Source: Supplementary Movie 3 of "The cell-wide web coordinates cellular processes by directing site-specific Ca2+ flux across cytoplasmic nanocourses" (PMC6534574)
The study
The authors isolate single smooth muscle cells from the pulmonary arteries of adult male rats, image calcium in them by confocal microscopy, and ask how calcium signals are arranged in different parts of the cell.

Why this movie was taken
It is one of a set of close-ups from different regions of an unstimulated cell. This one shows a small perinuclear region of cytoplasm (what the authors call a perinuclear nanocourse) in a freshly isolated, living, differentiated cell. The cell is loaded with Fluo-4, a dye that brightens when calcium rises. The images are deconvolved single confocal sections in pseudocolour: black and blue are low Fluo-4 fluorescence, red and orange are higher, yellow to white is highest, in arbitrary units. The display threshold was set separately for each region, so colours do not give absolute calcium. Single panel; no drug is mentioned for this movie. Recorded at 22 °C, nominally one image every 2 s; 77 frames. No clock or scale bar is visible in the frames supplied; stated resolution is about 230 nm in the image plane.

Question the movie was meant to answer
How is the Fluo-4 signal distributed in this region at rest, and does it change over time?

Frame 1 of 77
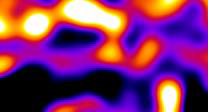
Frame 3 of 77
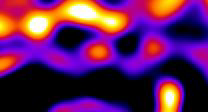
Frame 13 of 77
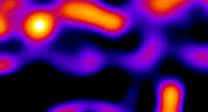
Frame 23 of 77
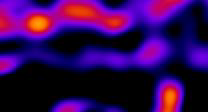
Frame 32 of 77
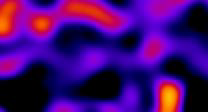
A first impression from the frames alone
Bright foci fade while the dark cytoplasm fills, so spatial contrast is lost without a simple overall loss of signal. Seen: the saturated foci of frame 1 end clearly dimmer, while much of the near-floor band reaches intermediate signal by frames 52-77. Established: ordinary bleaching lowers all dye-containing sites and cannot fill dark areas. Inference: calcium confinement may weaken through reticulum leak, reduced SERCA uptake, buffer exhaustion or light stress. Alternatives are dye moving out of compartments, focal drift into different cytoplasm, or deconvolution of increasingly noisy data with a changing background estimate. If the cause is biological, imaging itself may dissolve the resting pattern.

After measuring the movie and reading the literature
Bright calcium spots fade, then dark areas fill
In one movie of a resting artery muscle cell the bright calcium-dye spots fade and, from about a minute and a half in, dark areas fill with a different but stable pattern; bleaching followed by a change in the imaged slice of cell is the likeliest reading, but a real spread of calcium or dye cannot be ruled out.

What caused the filling could not be tested: no z-stack, raw image, light-dose series or reference dye is supplied, and this is one region of one cell.

The first reader saw correctly. The bright foci fall from 212 to about 70-85 display units, while pixels that began at the floor rise from near 0 to 25-48. Relative contrast drops from about 1.1 to 0.36. The filling survives ROI-free measures, late-chosen regions and use of only the dimmest frames.

It is two events and not one exchange. For about 24 frames the field dims as a nearly scaled copy of itself, and dark areas stay dark. Dimming with rising contrast occurs in 3 of 3 undrugged comparison movies and is what bleaching against a fixed threshold gives. Black here means below threshold: the paper's own Supplementary Fig. 5 turns dim areas black by threshold alone. Most loss from the foci happens in this phase, before any filling, so there is no one-for-one transfer.

Filling begins around frames 40-50. It is not noise: alternate late frames agree at 0.98. Neighbouring blocks agree at 0.95-0.96 while similarity to the opening falls to 0.56, so one pattern gives way smoothly to another. My preferred cause, about 40%, is a slow change of the optical section, with axial resolution of 582 nm and two-dimensional deconvolution.

Several results count against it. Sideways drift is small, the authors say they excluded cells that lost focus, and filling starts at the edges of the dark areas and works inward, leaving the deep interior black. Spreading calcium or dye would also do this, and so might a lifted, clipped image. Whole-field jumps, as at frame 52, show some common-mode component.

Other movies do not settle it. Undrugged recordings show no filling, 0 of 3, but stop too early. Contrast falls in both drug movies; only Movie 7 clearly fills, under a calcium-release agonist. Movie 10 loses contrast while dimming, against my general bleaching rule, but it also drifts.

The paper plots a short resting decline (Fig. 2c) and cites photo-toxicity. I found no mention of the filling. Light-induced loss of calcium confinement remains possible, about 12%. The practical point is modest: in this movie, late hotspot ratios may not refer to the same structures as early ones. A reference dye with z-stacks before and after would decide it.

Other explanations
(a) Real calcium rise in formerly low cytoplasm (leak, failing uptake, light stress), about 25%. FOR: mean recovers after f40; filling is edge-inward; photo-toxicity limited runs to 2-6 min; Movie 7 fills when a release-channel agonist is applied (coarse dark 35 -> 79, bright 113 -> 107). AGAINST: discrete stable structures, interior and corners stay at floor; 0 of 3 undrugged controls fill, though they are short.
(b) Dye redistribution between compartments, about 15%. FOR: edge-inward filling; single-wavelength dye; authors first suspected organelle loading. AGAINST: as (a). Cannot be separated from (a) here.
(c) Deconvolution, background or threshold change per frame, about 15%. FOR: whole-field jumps (f52 +15.6 over 92% of pixels), offset +26 at f51->52, tile fluctuations correlated 0.5, and deep interiors staying black is what a lifted clipped image would show. AGAINST: one gain+offset applied to the displayed image gives a flat dark region (SD 0.1) where SD 22.5 is seen, though clipping hides sub-threshold structure, so this test is not decisive. Dimming gains contrast in 3 of 4 dimming movies; Movie 10 is the exception, losing contrast while dimming.
(d) Noise or ROI selection alone, under 5%: odd/even 0.98-0.99 and ROI-free CV exclude it.

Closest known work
Nearest opened: PMC6534574 (source): same cells, short resting decline plotted, photo-toxicity limit stated. Left as new: only the later dark filling and pattern change in one movie, cause unknown.
PMC7587525 (opened): author's own review; variegated Fluo-4 was at first thought to be erroneous organelle loading; repeats the 2-6 min limit; no flattening.
PMC10880540 (opened, only the abstract passage returned): Fluo-4 intensity depends on indicator concentration, path length, excitation, detector; general caution in sensory neurons.
PMC2835761 (not opened, search abstract): BAPTA-type dyes inducing calcium spikes in neurons; a different indicator side-effect.
Searches 26-29, 32, 33 returned no paper on loss of resting Fluo-4 contrast under imaging; the search covers titles and abstracts only.

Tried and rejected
Rigid drift (small). Local optical flow: late correlation 0.56 -> 0.64 only; residual displacement p90 10.6 px, but flow also fits intensity change. Gain+offset null: fails on the displayed image, limited by clipping. My first wording, that new structures appear in place and not by spreading, was withdrawn after a check showed edge-inward filling. Template matching to place this region in a whole-cell movie failed its positive control (Movie 4 in Movie 1, best 0.79, not unique), so nothing is concluded. Movie 7 as confirmation: dark 23 -> 71, bright 165 -> 116, CV 0.62 -> 0.31, but drug present and outline grows slightly. Movie 10 f1-29: CV 0.39 -> 0.26, coarse bright 50 -> 34, dark 23 -> 26, with median drift about 10-14 px.

